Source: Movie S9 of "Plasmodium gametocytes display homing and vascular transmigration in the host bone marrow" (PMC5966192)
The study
The authors use intravital confocal microscopy in living, anaesthetised mice infected with the rodent malaria parasite Plasmodium berghei to examine where gametocytes (the sexual stages, carried inside red blood cells, that transmit to mosquitoes) are found and how they behave inside and outside blood vessels.

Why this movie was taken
It is one of several recordings of purified gametocytes in a UBC-GFP mouse. Host cells express GFP from the ubiquitin promoter (green), and GFP accumulation makes vessel walls visible; parasites are red (mCherry). There is a single panel. The printed label IV means intravascular; white arrowheads mark particular gametocytes chosen by the authors. The legend does not name the organ; related movies are of bone marrow or spleen. The printed clock runs from 0.0 to 39.8 s over 200 frames, about 0.2 s apart. Scale bar 20 µm.

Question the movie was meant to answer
How does each gametocyte in the field behave over time, does its position change, and how does it relate to the vessels and their walls?

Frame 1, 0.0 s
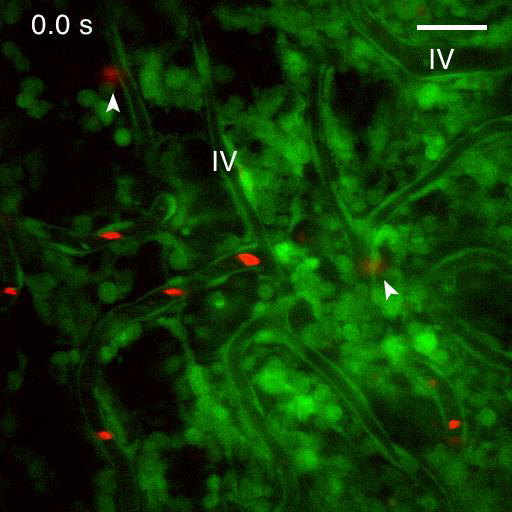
Plasmodium gametocytes, the parasite's sexual stages, travel inside host red blood cells and must be in circulating blood when a mosquito feeds. In other work, immature gametocytes develop in the bone marrow and spleen, many of them outside vessels (PMC3472181 for human marrow; PMC9045723), so they must cross or be held at the endothelium. This movie probes where each mCherry-positive gametocyte sits relative to the vessel wall, and whether it flows, adheres or moves by itself.

The host tissue here is densely packed with rounded GFP-positive cells, probably haematopoietic cells, and threaded by narrow vessels. Paired GFP-rich walls, presumably endothelium, enclose dark lumens often little wider than a blood cell, so passing infected cells run close to the wall.

Several compact, bright gametocytes lie between such walls, including three along one branching capillary (two in its upper stretch, one in its descending limb), and are therefore intravascular. They are flattened in the same direction even where their vessels run differently, which suggests flow distorted by scanning rather than squeezing, though one frame cannot establish movement. The two arrowed gametocytes differ: one lies just outside a thin vessel, and the other sits among host cells near a vessel junction. Both look diffuse, probably slightly out of focus, so their extravascular position is likely but provisional.

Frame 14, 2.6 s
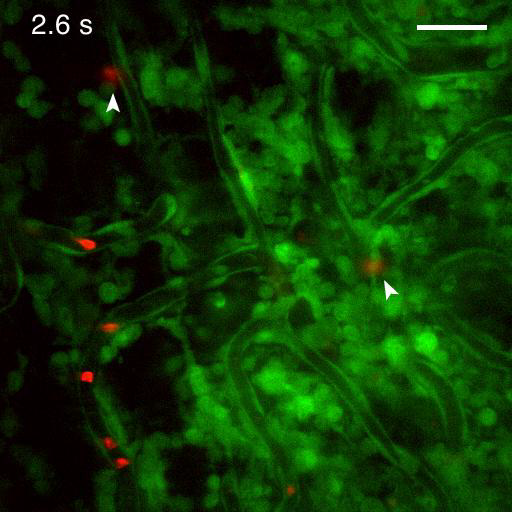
Blood flow is carrying infected red cells up the descending limb of the branching capillary, round its bend and on to the central junction, while the two arrowed gametocytes hold their places. The gametocyte in the limb at 0.0 s has a match near the junction at 0.2 s, about 84 µm further on, and similar steps recur at 0.6–0.8 s and 1.2–1.4 s. That is roughly 0.4 mm/s or more, so each cell is seen only once or twice before it leaves: all three present at 0.0 s are gone by 0.4 s. The four strung along the limb and bend at 2.6 s are therefore new arrivals. Such speed and a shared direction fit passive transport.

In the left-hand vessel above it, gametocytes occupy nearly the same spot at 2.2 and 2.6 s, but the vessel is clear at 2.4 s, so a second cell followed the first.

The wide vessel marked IV is also perfused, since gametocytes and a GFP-positive cell, probably a leukocyte, appear in its lumen.

Both arrowed gametocytes stay put to within a fraction of a cell width. Being outside the flow would explain this and strengthens the extravascular reading, but firm adhesion in an out-of-focus vessel remains possible. Neither shows active migration so far.

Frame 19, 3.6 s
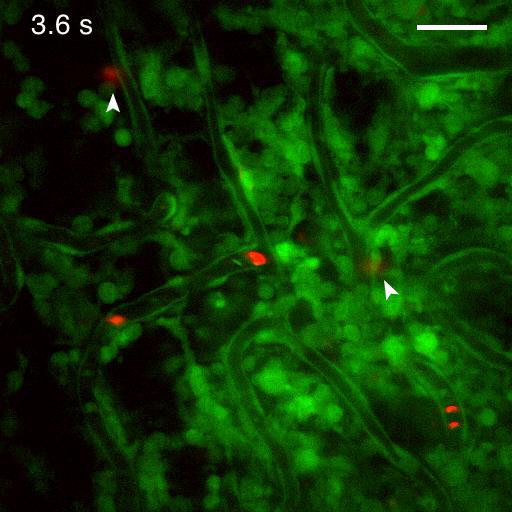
Flow keeps replacing the intravascular gametocytes, and more vessels prove to be perfused. Gametocytes appear briefly in the curved vessel beyond the right arrowed cell, in the wide vessel and, once at 3.0 s, in the upright vessel between the IV-marked central vessel and the wide one. The IV-marked central vessel itself shows none. In the branching capillary the limb holds a gametocyte at 3.4 s and a match lies near the junction at 3.6 s, again over 80 µm on in one step. The gametocyte at the bend at 3.6 s is thus one of a succession of passing cells, with no sign of one stuck there.

The gametocytes look different according to how their vessel runs. The one in the upright vessel is stretched along it, whereas those in the descending limb and the curved vessel are flattened across the lumen. Red-cell deformation may contribute, but cells flowing with the scan would look long and those flowing against it short, which agrees with the limb's direction of flow. A tiny GFP-positive sliver in the capillary at 3.4 and 3.6 s is possibly a platelet.

Both arrowed gametocytes stay put. The right one dims without shifting, probably through focus, and neither migrates visibly.

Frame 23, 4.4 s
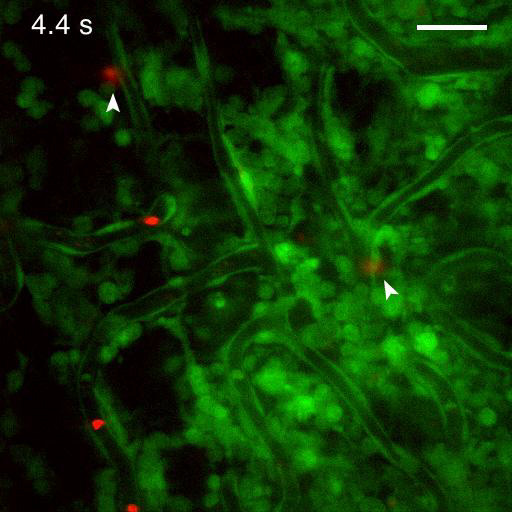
Blood flow keeps clearing and reloading the vessels. The branching capillary, including its bend, is empty of gametocytes at 3.8 s, holds two at 4.0 s, has none in sharp focus at 4.2 s, and shows two in its descending limb, the inflow side, at 4.4 s. Each set has time to cross the whole visible capillary before the next frame, so successive arrivals explain this and retention at the bend is not needed. The left-hand vessel, clear at 3.8–4.2 s, has a gametocyte again near its curled end at 4.4 s.

The wide vessel differs briefly. A gametocyte stretched along the lumen at 3.8 s is followed by a compact one about 8 µm further along, which shifts only about 1 µm by 4.2 s and is gone by 4.4 s. One infected cell may have slowed near the wall at the bend, although successive cells could produce the same sequence.

Both arrowed gametocytes hold position. The right one regains some brightness in place, supporting a focus change rather than departure.

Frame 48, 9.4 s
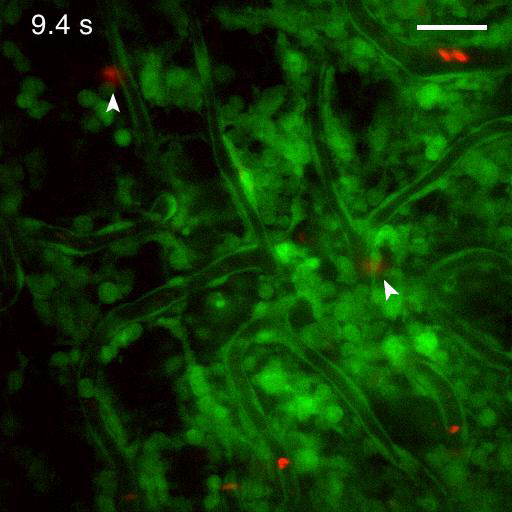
Passive carriage still dominates: flow moves infected red cells through the network at irregular intervals, while both arrowed gametocytes stay within a fraction of a cell width for another 5 s. Sustained directed migration therefore looks unlikely for them so far, and the extravascular reading gains some support, though stable adhesion remains possible.

The curved vessel carries three gametocytes at 5.2 s, none at 6.0 or 6.8 s, then one at 7.8 and 9.4 s. The branching capillary is often empty, but at 7.8 s a large gametocyte curves through its junction end, perhaps as its red cell turns out of the plane there. A vessel at lower centre is perfused too, with gametocytes at 5.6 and 9.4 s. A rounded GFP-positive cell, probably a leukocyte, also appears in the capillary's descending limb at 9.4 s.

A faint mCherry spot just beyond the central junction keeps its place throughout, so it may be a third stationary gametocyte, deeper than the focal plane.

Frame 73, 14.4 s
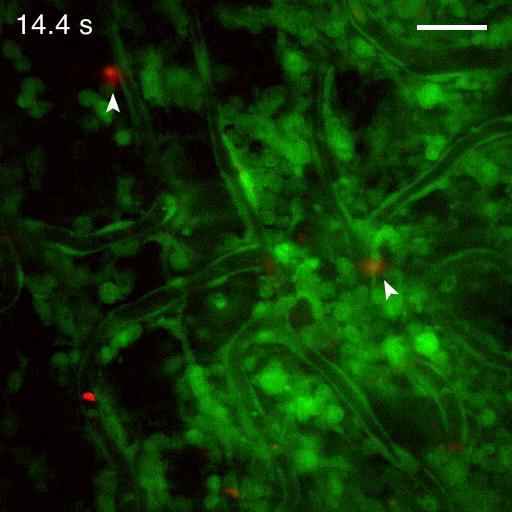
Blood flow delivers more infected red cells after a sparse spell. Only a few are in view at 11.0 s, but at 12.0 and 12.8 s gametocytes occupy the branching capillary and the left-hand, curved and wide vessels, and few remain by 13.6 s. Chance could bring independent arrivals together like this, so it need not mean a shared pulse. In the capillary, gametocytes in the descending limb at 12.0 and 12.6 s each have a match near the junction one frame later, about 85–90 µm on. The limb site occupied at both 12.0 and 12.8 s is empty at 12.2 s, so successive cells passed it and none paused.

The rounded GFP-positive cell in that limb has gone by 9.6 s, so it was probably a circulating leukocyte inside the lumen.

Both arrowed gametocytes and the faint third spot stay put. The left one brightens in place whenever its neighbouring vessel wall fades, and the reverse, so it lies at a different depth from that vessel. This favours an extravascular position without excluding another, unseen vessel.

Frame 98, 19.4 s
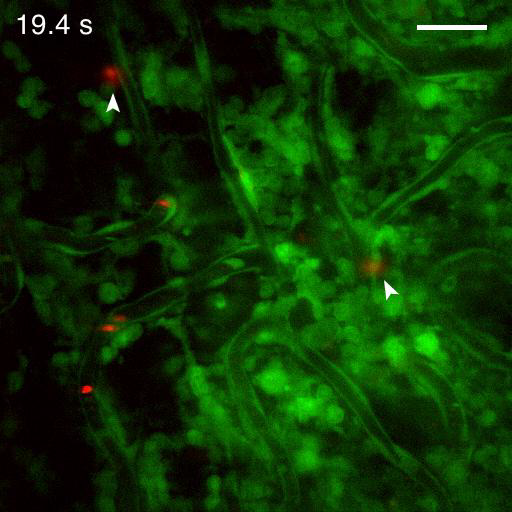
Flow goes on delivering infected red cells at irregular intervals while the arrowed gametocytes stay put, so passive carriage and stationary residence still coexist within the same field. Gametocytes low in the branching capillary's descending limb at 15.4, 15.8 and 17.2 s each have a match near the junction 0.2 s later, 85–90 µm on, so flow still runs from the limb to the junction at roughly 0.4 mm/s or more. The capillary holds two gametocytes at 15.2 s, none at 16.8 or 17.8 s, and two close together midway along at 18.6 s. That pair has left by 18.8 s, so the similar pair at the bend at 19.4 s, which lies upstream, is a new arrival. A small GFP-positive body in the upper stretch is probably a platelet or leukocyte.

The left-hand and wide vessels also receive gametocytes intermittently, without lasting retention.

The left arrowed gametocyte dims in place as the neighbouring vessel's walls sharpen, again as expected if it lies outside that vessel at a different depth. The right arrowed gametocyte and the faint third one show no migration either.

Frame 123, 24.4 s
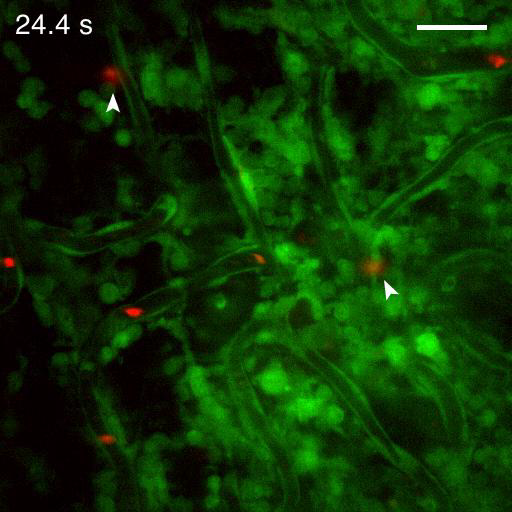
Blood flow keeps bringing infected red cells round the branching capillary, and this interval hints at where they go. At 23.6 s a smeared gametocyte signal turns down beside the central junction, with a sharp gametocyte following it in the upper stretch. Two of the gametocytes in the descending limb at 23.4 s lie about 85–90 µm upstream, at similar spacing, so they are probably the same cells. The leading one is blurring as it leaves the focal plane for a deeper limb.

A gametocyte midway along at 23.6 s and another nearer the bend at 24.4 s are different cells, since single-frame matches at 24.0–24.2 and 24.2–24.4 s again cross nearly 90 µm toward the junction. The midway stretch is occupied at 22.0 and 23.6 s but empty at 22.8 s, so cells pass without being retained. The GFP-positive body in the upper stretch has gone by 20.2 s, so it was probably circulating.

Gametocytes also pass through the wide vessel and the vessel at the left margin. Both arrowed gametocytes and the faint third stay put, showing no migration.

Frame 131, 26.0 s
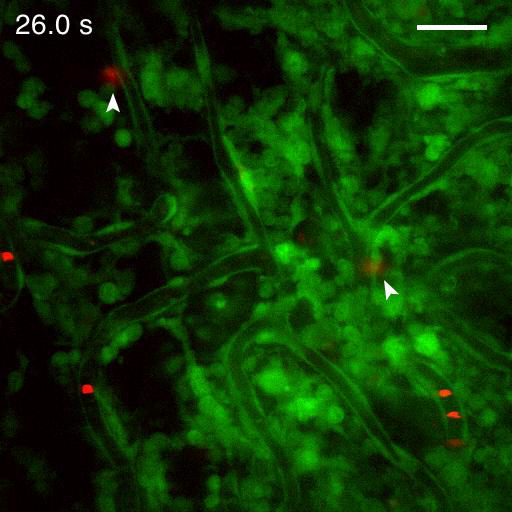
Blood flow clears and reloads the branching capillary within single frame steps. At 24.4, 24.6 and 24.8 s a gametocyte lies successively closer to the descending limb, which imitates slow drift. Flow elsewhere in the movie carries matched cells the other way, toward the junction, at about 85 µm per step, so these are more simply different cells caught in turn. One more is at the bend at 25.0 s, one midway at 25.2 s and a close pair at the bend at 25.4 s, and the capillary is then clear until another enters the limb by 26.0 s. Nothing in this sequence requires slowing at the bend.

Flow also loads the curved vessel, which shows single gametocytes at intervals and then three in line at 26.0 s. In the left-hand vessel, an elongated gametocyte lies along the lumen at 25.8 s and is gone by 26.0 s, its shape consistent with red-cell deformation or motion during the scan.

Through all this, both arrowed gametocytes and the faint third stay put, so they are uncoupled from flow and show no migration.

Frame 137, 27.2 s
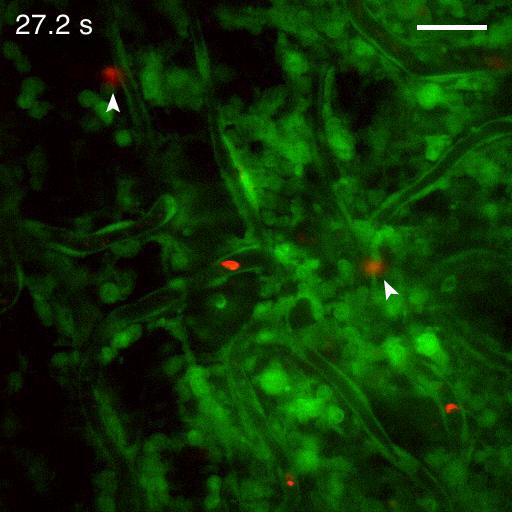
Flow is still carrying infected red cells out of the branching capillary at its junction end. A gametocyte curves there at 26.8 s and another at 27.0 s, fading as it turns down out of the plane. The compact gametocyte about 10 µm short of it at 27.2 s has a match low in the descending limb at 27.0 s, nearly 90 µm upstream. These are therefore successive cells leaving by the same turn, and a pause there is not needed to explain them.

A streak over 12 µm long in the wide vessel at 26.4 s suggests rapid motion or cells in file, while the curved vessel shows gametocytes only about 4 µm apart at 27.0 and 27.2 s, through slowing or replacement. A small signal in the lower-central vessel behaves differently: it keeps both its site and its internal pattern from 26.8 to 27.2 s, so that cell or fragment is probably held briefly.

Both arrowed gametocytes stay put. The right one brightens as nearby walls blur, consistent with tissue moving through focus, not migration.

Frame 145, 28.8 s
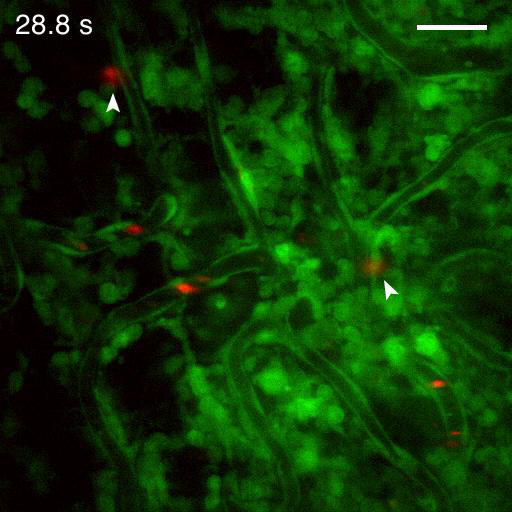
Blood flow empties and refills the branching capillary too fast for most infected red cells to be seen more than twice. The gametocyte in its upper stretch at 27.2 s is gone by 27.4 s, having needed only about 20 µm more to pass the junction. Another is midway along at 27.8 s and gone by 28.0 s. A close pair low in the descending limb at 28.6 s is matched by a similar pair in the upper stretch at 28.8 s, over 80 µm further on. The pair keeps together, which makes this one of the clearer views of flow toward the junction.

The lower-central signal stays at its site through 27.4 s and is gone from it by 27.6 s. About 0.6 s with an unchanged pattern supports brief holding of one cell, not lasting adhesion. By 28.8 s the left-hand and curved vessels each carry gametocytes too.

Both arrowed gametocytes and the faint third remain in place. The arrowed ones brighten and dim about twice a second as seen at this frame rate, probably as breathing shifts the tissue through focus, so they still appear uncoupled from flow and show no migration.

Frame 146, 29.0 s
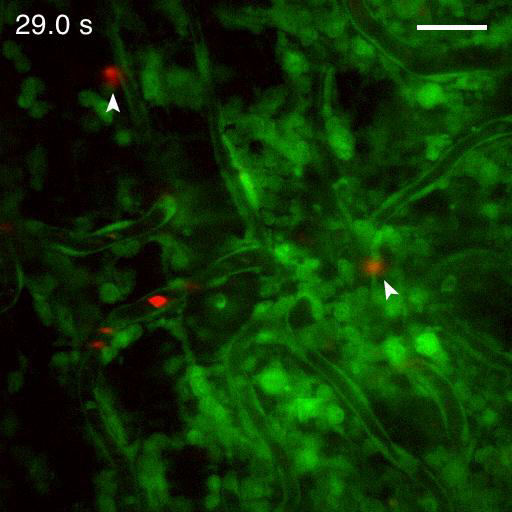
Blood flow has brought three or four new infected red cells into the branching capillary, the two arrowed gametocytes taking no part. The pair in the upper stretch at 28.8 s needed only about 30–35 µm more to leave through the junction and has probably gone. The bright gametocyte now midway along, the dim one just ahead of it and the two smaller signals at the bend lie upstream of it, so they are best read as the next cells round the bend, having entered the limb since the last frame. Reading the bright one as the old pair sliding back about 9 µm would need reversed flow, for which there is no other support.

The curved vessel loses its sharp gametocytes and the left-hand vessel loses its two, so neither retained them. Faint signals appear by the left-hand vessel's curled end and at the left margin, probably other passing cells.

The surrounding walls and cells change focus, yet both arrowed gametocytes and the faint third keep their places, again showing no migration.

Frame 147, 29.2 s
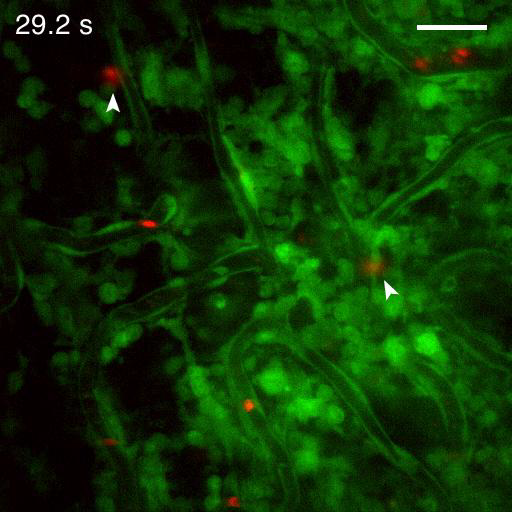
Blood flow flushes the branching capillary's middle stretch and bend in one frame step. All four gametocyte signals leave, and even the hindmost, at the bend, had to cover more than 60 µm to pass the junction, which means at least 0.3 mm/s. The single flattened gametocyte now in the descending limb lies upstream of where they were, so it is a fresh arrival and not one of them moving on. The capillary walls stay sharp, so loss of focus is a weaker explanation.

Other vessels load as this one empties: two groups of gametocytes enter the wide vessel, one lies just inside the left-hand vessel's curled end, and one sits between the walls of the lower-central vessel. Another appears at the lower edge, where no clear wall shows whether it is enclosed.

Both arrowed gametocytes and the faint third hold their places. The wall beside the left one sharpens without that cell shifting, again consistent with residence outside the flow.

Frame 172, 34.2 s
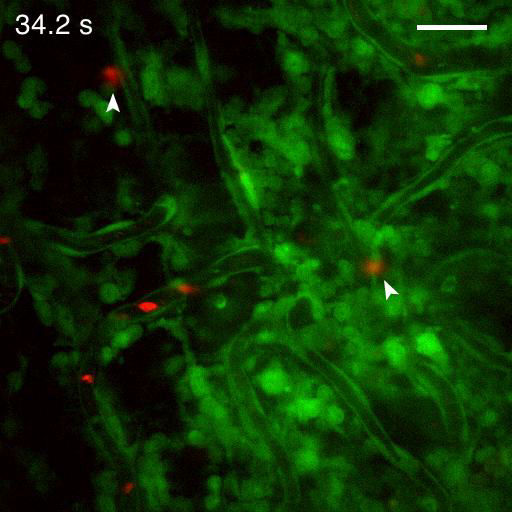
Blood flow runs on with sparse traffic, slows briefly in the branching capillary around 30.2–30.4 s, then brings more cells by 34.2 s. At 30.2 s a GFP-positive cell as wide as the lumen, probably a leukocyte, sits in the descending limb with a gametocyte about 13 µm behind it. By 30.4 s both have advanced only 3–4 µm, and by 30.6 s a similar pair lies near the junction, over 60 µm on. If they are the same cells, flow almost stopped behind or with the leukocyte and then resumed. That site in the limb is empty at 29.4 and 29.6 s, so the gametocyte seen there at 29.2 s was a different cell, not one held throughout.

The limb holds three gametocytes at 30.8 s, and traffic is thin from about 31.4 to 32.8 s. At 34.2 s three infected cells lie in the middle stretch with two more in the limb, upstream.

The left-hand, curved and wide vessels, and the one at the left margin, also receive gametocytes without lasting retention. A diffuse mCherry signal fills the dark hollow below the central junction at 33.4 s, so this is probably a perfused vessel cut across, with a cell passing out of focus.

Both arrowed gametocytes and the faint third hold position while flow around them varies, again showing no migration. Their residence fits a place outside the lumen, but adhesion is not excluded.

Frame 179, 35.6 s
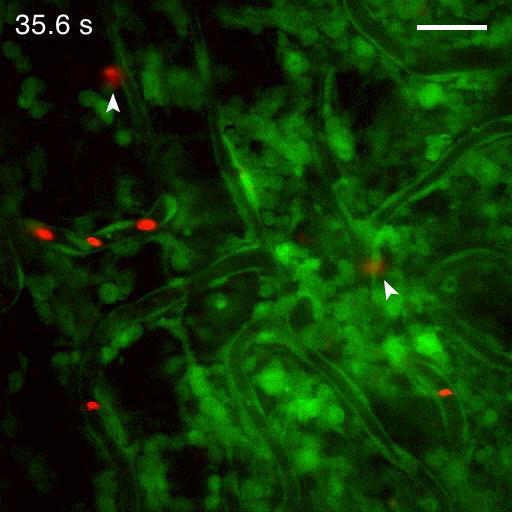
Blood flow clears the branching capillary's middle stretch, then loads the left-hand vessel. That vessel shows no sharp gametocytes at 35.4 s but holds three, spread over about 30 µm, at 35.6 s. Its walls stay visible, and its cells are skewed as if moving toward the curled end, so the leading one probably covered at least 35 µm in 0.2 s. That is a minimum of about 0.17 mm/s, unless it came from another depth.

The branching capillary is no slower than before: gametocytes low in the descending limb at 34.2 and 34.8 s have matches in the upper stretch 0.2 s later, about 80 µm on. Signals that recur in the limb between 35.2 and 35.6 s are therefore best read as one cell replacing another. In the curved vessel, a signal barely shifts between 35.4 and 35.6 s: a brief pause or another replacement.

Both arrowed gametocytes and the faint third stay put; the right one only dims. None shows migration, even as neighbouring vessels load and clear within a frame.

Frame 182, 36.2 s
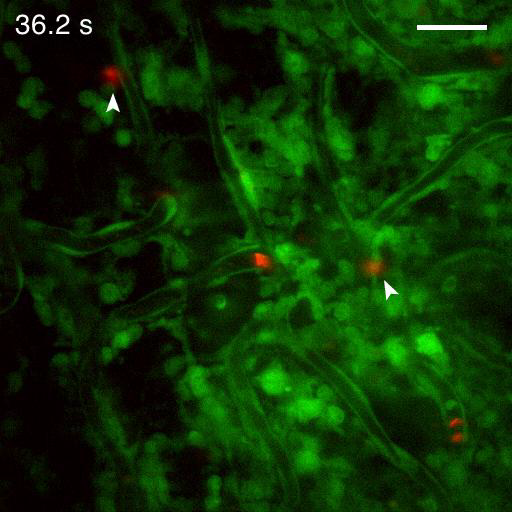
Blood flow flushes the left-hand vessel within 0.2 s, all three gametocytes leaving while its walls stay visible, and at the same time cells keep running through the branching capillary to the junction. A gametocyte low in the descending limb at 35.8 s has a match in the upper stretch at 36.0 s, about 86 µm on, and a second one in the limb at 36.0 s has a match at the junction end at 36.2 s, about 94 µm on. These agree on roughly 0.45 mm/s or more. The pair at the bend at 35.8 s has therefore probably left by 36.0 s, and the smaller pair then in the limb is a later arrival; by 36.2 s the limb is clear, so nothing was retained there.

In the capillary's upper half, a speck, then a gametocyte, then a larger one appear progressively nearer the junction, which is downstream, each probably a different cell.

The curved vessel empties at 35.8 s, so its apparent pause was brief. It then reloads, showing two gametocytes just ahead of a small GFP-positive body, possibly a leukocyte or platelet.

Both arrowed gametocytes and the faint third hold position, the right one only brightening slightly, so none shows migration.

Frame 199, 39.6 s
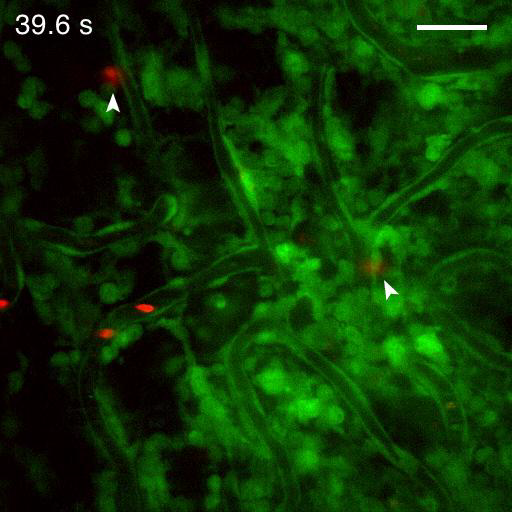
Blood flow keeps exchanging infected red cells through the network, while the two arrowed gametocytes and the faint third stay where they began. The left-hand vessel holds two gametocytes at 38.0 s, none at 38.4 s, and another pair within about 4 µm of the same sites at 39.0 s, so recurrence at one site can be replacement. The branching capillary likewise empties and reloads. Gametocytes in its descending limb at 36.4 and 39.0 s have matches in the upper stretch one frame later, about 75–85 µm on, and two more are coming round its bend at 39.6 s. A small GFP-positive body, probably a leukocyte or platelet, appears in its upper stretch at 39.0 s.

A diffuse mCherry signal beside the hollow below the central junction at 38.0 s supports a deeper perfused vessel there.

The right arrowed gametocyte dims as nearby walls sharpen, without shifting. Over 40 s, the arrowed cells show no displacement beyond about 0.3 µm, favouring extravascular residence; very slow migration and adhesion in an unseen vessel remain possible.

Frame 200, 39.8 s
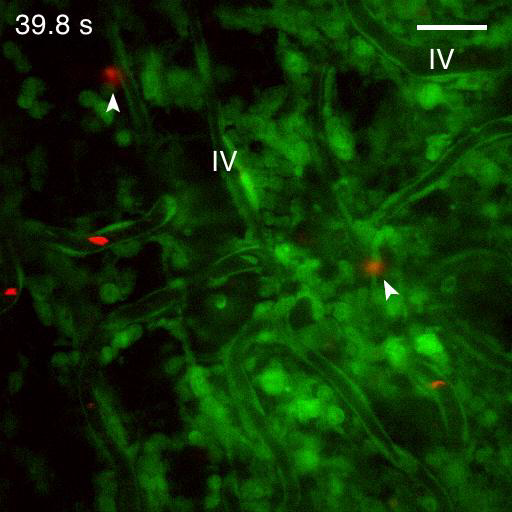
Blood flow makes one last exchange. Both infected red cells leave the branching capillary's bend and middle stretch within 0.2 s; to pass the junction they needed about 50–65 µm, within the speed seen here. The faint speck now in the descending limb lies upstream, so it is probably the next cell entering. Meanwhile a gametocyte appears between the left-hand vessel's walls. Signals in the curved vessel and at the left margin lie about 7 and 4 µm from their previous sites, through movement or replacement.

Both arrowed gametocytes and the faint third stay put, the right one merely brightening. The movie thus separates two behaviours: passive, flow-driven transit in vessels, and stationary residence uncoupled from flow. The stationary cells are probably extravascular, most clearly the left one beside its vessel. Neither active migration nor crossing of a wall was seen, but 40 s cannot exclude slow migration, and an unseen vessel remains possible.

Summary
Host vessels carry gametocyte-infected red cells passively through densely packed GFP-positive tissue, probably haematopoietic. In the branching capillary, flow runs up the descending limb, round the bend and out at the central junction. Gametocytes low in the limb repeatedly have a match 75–95 µm further on one frame later (for example 0.0–0.2, 12.0–12.2, 28.6–28.8 and 35.8–36.0 s), so they travel at roughly 0.4–0.7 mm/s and cross the visible 120 µm in about a frame or two. Three gametocytes are in it at 0.0 s and none at 0.4 s. Most apparent slow shifts or pauses are therefore one cell replacing another. Two exceptions are a small signal held in the lower-central vessel from 26.8 to 27.4 s, and a brief slow-down behind a probable leukocyte at 30.2–30.4 s. Cells arrive irregularly, but no more so than independent random arrivals would.

Both arrowed gametocytes, plus a fainter mCherry spot beyond the central junction, keep their places from 0.0 to 39.8 s. The arrowed ones brighten and dim about twice a second as nearby walls lose and regain focus, so these changes look optical rather than migratory. The stationary cells are uncoupled from flow, as expected for infected cells held in tissue outside vessels, where other work places many developing gametocytes (PMC3472181, PMC9045723).

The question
The movie answers this partly. It is clear on behaviour: gametocytes between GFP-positive walls come and go with flow, while the arrowed ones move no more than about 0.3 µm in 40 s. It is less clear on location. The left arrowed gametocyte lies just outside a thin vessel's wall, and it brightens when that wall fades, so it sits at another depth and is probably extravascular. The right one lies among host cells near a junction, probably also outside, but no complete wall defines its position. A single plane cannot exclude adhesion in an unseen vessel. No gametocyte visibly crossed a wall or actively migrated, though 40 s cannot rule out slow movement.

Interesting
1. The right arrowed gametocyte's mCherry overlaps GFP, unlike the left one's. The overlapping GFP dims when the mCherry brightens, as does the GFP tissue around it, so the two probably lie at different depths and merely overlap. That argues against a parasite inside a GFP-positive macrophage or reticulocyte, with moderate to low confidence. Z-stacks with macrophage and erythroid-surface labels would settle it.

2. A leukocyte may briefly hold up a capillary. At 30.2 s a GFP-positive cell filling the descending limb, with a gametocyte about 13 µm behind, advances only about 3 µm by 30.4 s; a similar pair is over 60 µm on by 30.6 s. Confidence is low to moderate, because identities rest on shape and order. Faster imaging with labelled leukocytes and plasma would test it.

3. Some clear-walled vessels carry no gametocyte in any frame: the IV-marked central vessel, the long diagonal one at lower centre and the thin one beside the left arrowed cell. They may be poorly perfused or receive few infected cells. Confidence is low, because cells flowing with the scan at about its speed would rarely be caught. Labelled dextran, uninfected red cells and a second scan direction would test this.

